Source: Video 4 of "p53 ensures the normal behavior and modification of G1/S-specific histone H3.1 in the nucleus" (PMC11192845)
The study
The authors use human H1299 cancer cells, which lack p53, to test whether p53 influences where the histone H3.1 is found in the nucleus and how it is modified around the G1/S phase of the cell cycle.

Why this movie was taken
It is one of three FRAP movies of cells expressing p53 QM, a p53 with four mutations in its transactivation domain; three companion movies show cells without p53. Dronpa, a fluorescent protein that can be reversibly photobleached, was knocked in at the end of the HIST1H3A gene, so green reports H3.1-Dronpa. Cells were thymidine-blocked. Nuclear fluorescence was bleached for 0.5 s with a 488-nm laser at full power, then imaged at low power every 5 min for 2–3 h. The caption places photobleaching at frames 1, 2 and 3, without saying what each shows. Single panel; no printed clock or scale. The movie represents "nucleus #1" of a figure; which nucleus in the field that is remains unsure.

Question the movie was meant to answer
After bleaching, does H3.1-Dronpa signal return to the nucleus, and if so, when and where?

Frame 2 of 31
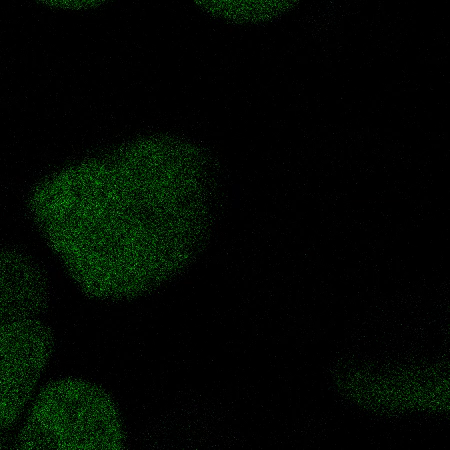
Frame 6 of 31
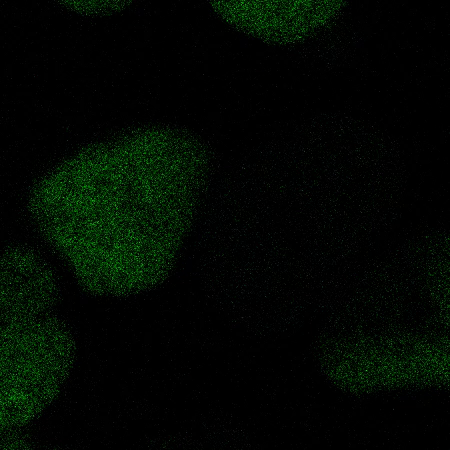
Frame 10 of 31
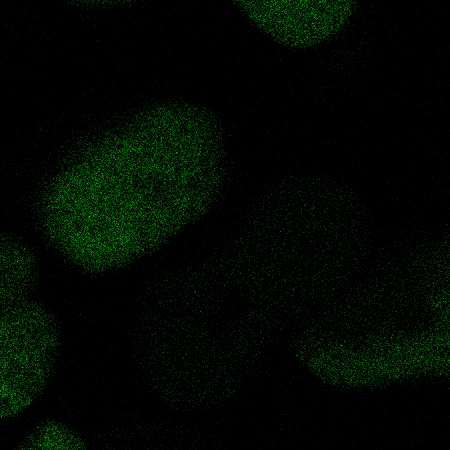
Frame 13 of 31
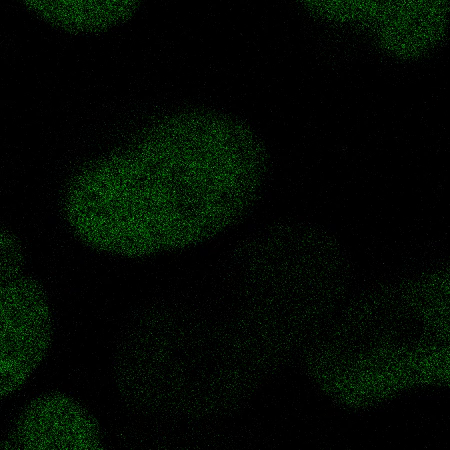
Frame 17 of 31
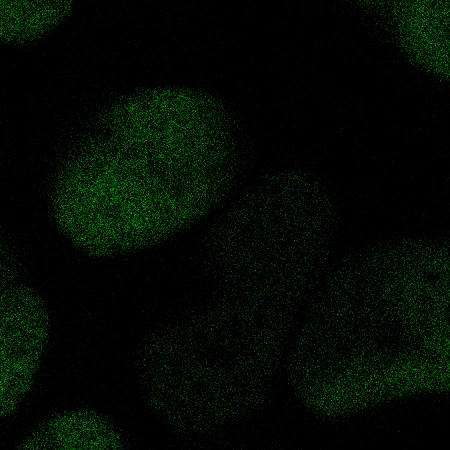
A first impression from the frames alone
The spared nucleus also dimmed at the bleach but never recovered, which neither simple reactivation nor simple import predicts. Frames show: the left neighbour is clearly dimmer in frame 2 than in frame 1, then stays nearly level, while the central nucleus rises from almost nothing to a little over a third of its start. Inference: if dark Dronpa simply switched back on, the dark fraction in the left neighbour should also return; if new H3.1-Dronpa simply accumulated, that nucleus should brighten too. A level neighbour beside a rising one suggests that both are relaxing toward a common steady level set by gain and loss. The loss could be imaging-driven off-switching or histone turnover. My earlier preference for reactivation in place is therefore incomplete. Different laser settings in frame 1 or permanent bleaching would weaken the argument.

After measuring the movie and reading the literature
"Spared" neighbour was half-bleached; its flat average hides change
In this movie the nucleus next to the bleached one was itself partly bleached by stray laser light, and its average brightness stays level because its darkened side slowly brightens while its brighter side slowly fades.

Said first: what switches signal on and off cannot be tested in these files, since fixed cells and varied imaging doses are absent, and the idea that all nuclei head for one common level came out against it.

The reader saw a neighbour dim at the bleach and stay dim while the bleached nucleus recovered. The averages are right: the neighbour drops from 66.5 to 42.7 and ends at 0.61 of its start; the central nucleus climbs from 0.01 to 0.35.

'Spared' is wrong. The neighbour keeps 89% at its far edge and only 10% at the edge facing the target, while lower-left nuclei keep 80-85%. That is spill of bleaching light. Detector gain looks unchanged; a modest power change is not excluded. Neighbours dim in all three other movies that contain one.

'Never recovered' is true only of the mean. The near quarter rises 0.49 to 0.56 and the far quarter falls 0.74 to 0.62, until the gradient matches frame 1. This happens mostly late, with slight opposite slopes early, so tilt or rotation remains a rival. One gain and one loss rate describe both sides and the central nucleus together, and dropping loss spoils the neighbour's fit.

Several measurements go against generalising. The central nucleus alone needs no loss. Of seven bleached nuclei fitted, two slow clearly, two weakly and three not, with fitted levels from 0.27 to 1.0. Of seven neighbours tracked, four sit at or move toward 60% and three do not; none of the five outside this movie is flat. An untargeted V3 nucleus fades only about 10%. The dark part of the half-bleached lower-right nucleus recovers more slowly than the central one, though its boundary persists to about frame 22, which speaks against wide mixing.

Return of dark Dronpa is my preferred gain, because little signal is visible outside nuclei and recovery seems fast for H3.1 synthesis under thymidine. Blue light is known to switch Dronpa off. Both are inference here; import with turnover gives identical equations.

The paper reads the recovery as H3.1 entry; Fig 4I shows the dimmed neighbour uncommented and the passages read mention no reactivation control. Photoswitching that mimics histone recovery, and misleading reference cells, are published for H2B-GFP (PMC4169462). What remains new is one Dronpa example over hours, useful as a caution.

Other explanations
1. Higher laser power or gain in frame 1. For: far nuclei also drop about 15%. Against: 0.89-to-0.10 gradient, stable noise ratio. Main cause under 3%; minor contributor possible.
2. Permanent bleaching. For: flat mean; V3's low plateau could mean a permanently lost fraction instead of ongoing loss. Against as the whole story: near side and V5 neighbours rise, far side falls. About 10% as main cause.
3. Mixing of bright and dark H3.1 inside the nucleus, or rotation/tilt of a depth-graded nucleus. For: mean nearly conserved, shape changes, convergence mainly late. Against: persisting boundary in the cut nucleus; free core histone about 1% at most for H2B (PMC4169462); far nuclei also fade. About 20%.
4. H3.1 import or synthesis balanced by turnover. Same equations, so fits cannot separate it; it is the paper's view for the gain. Against: 1.2-1.5% of initial signal per 5 min is about 15-18% per hour under thymidine block, which seems fast (inference). About 10%.
5. Focus, shape and edge-cropping drift. Explains jitter, may bias small slopes and the edge-cut neighbours; not the frame 2 drop.

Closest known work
Nearest: PMC4169462 (opened). Same: core histone FRAP (H2B-GFP), whole-nucleus bleach that recovers 6.5-16% by reversion, an imaging-set on/off equilibrium, and a warning that other regions or cells make misleading references. Left as new: Dronpa on H3.1, hours not seconds, and one spill-bleached neighbour whose sides drift oppositely.
PMC9223536 (opened): light near 490 nm excites Dronpa and switches it off; 400 nm switches it on. No FRAP.
PMC12672575 (opened): switching fatigue in reversible proteins including Dronpa(M159T); thermal recovery of rsEGFP2 over hours. No histone FRAP.
PMC10293259 (opened): H3.1 exchange by genetic sensor; no rate for this setting taken from it.
PMC3415426 (abstract only): bleaching during capture in FRAP models. PMC1157093 could not be opened.

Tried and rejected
Global gain/laser change as main cause. Saturation. Loss-free model for this movie's neighbour (poor fit), though it suits the central nucleus. Universal 60% level: rejected. My earlier statement that the cut nucleus's dark part recovers much like the central one is narrowed: it is slower. Not used: lower-right nucleus after frame 23 (mask shrinks), V6 nucleus (128,368) from frame 33, V1 bleached nucleus (masks fragment; not fitted), frames whose mask area left 0.6-1.4 of start in a check. Imaging dose and fixed cells cannot be tested with these files.

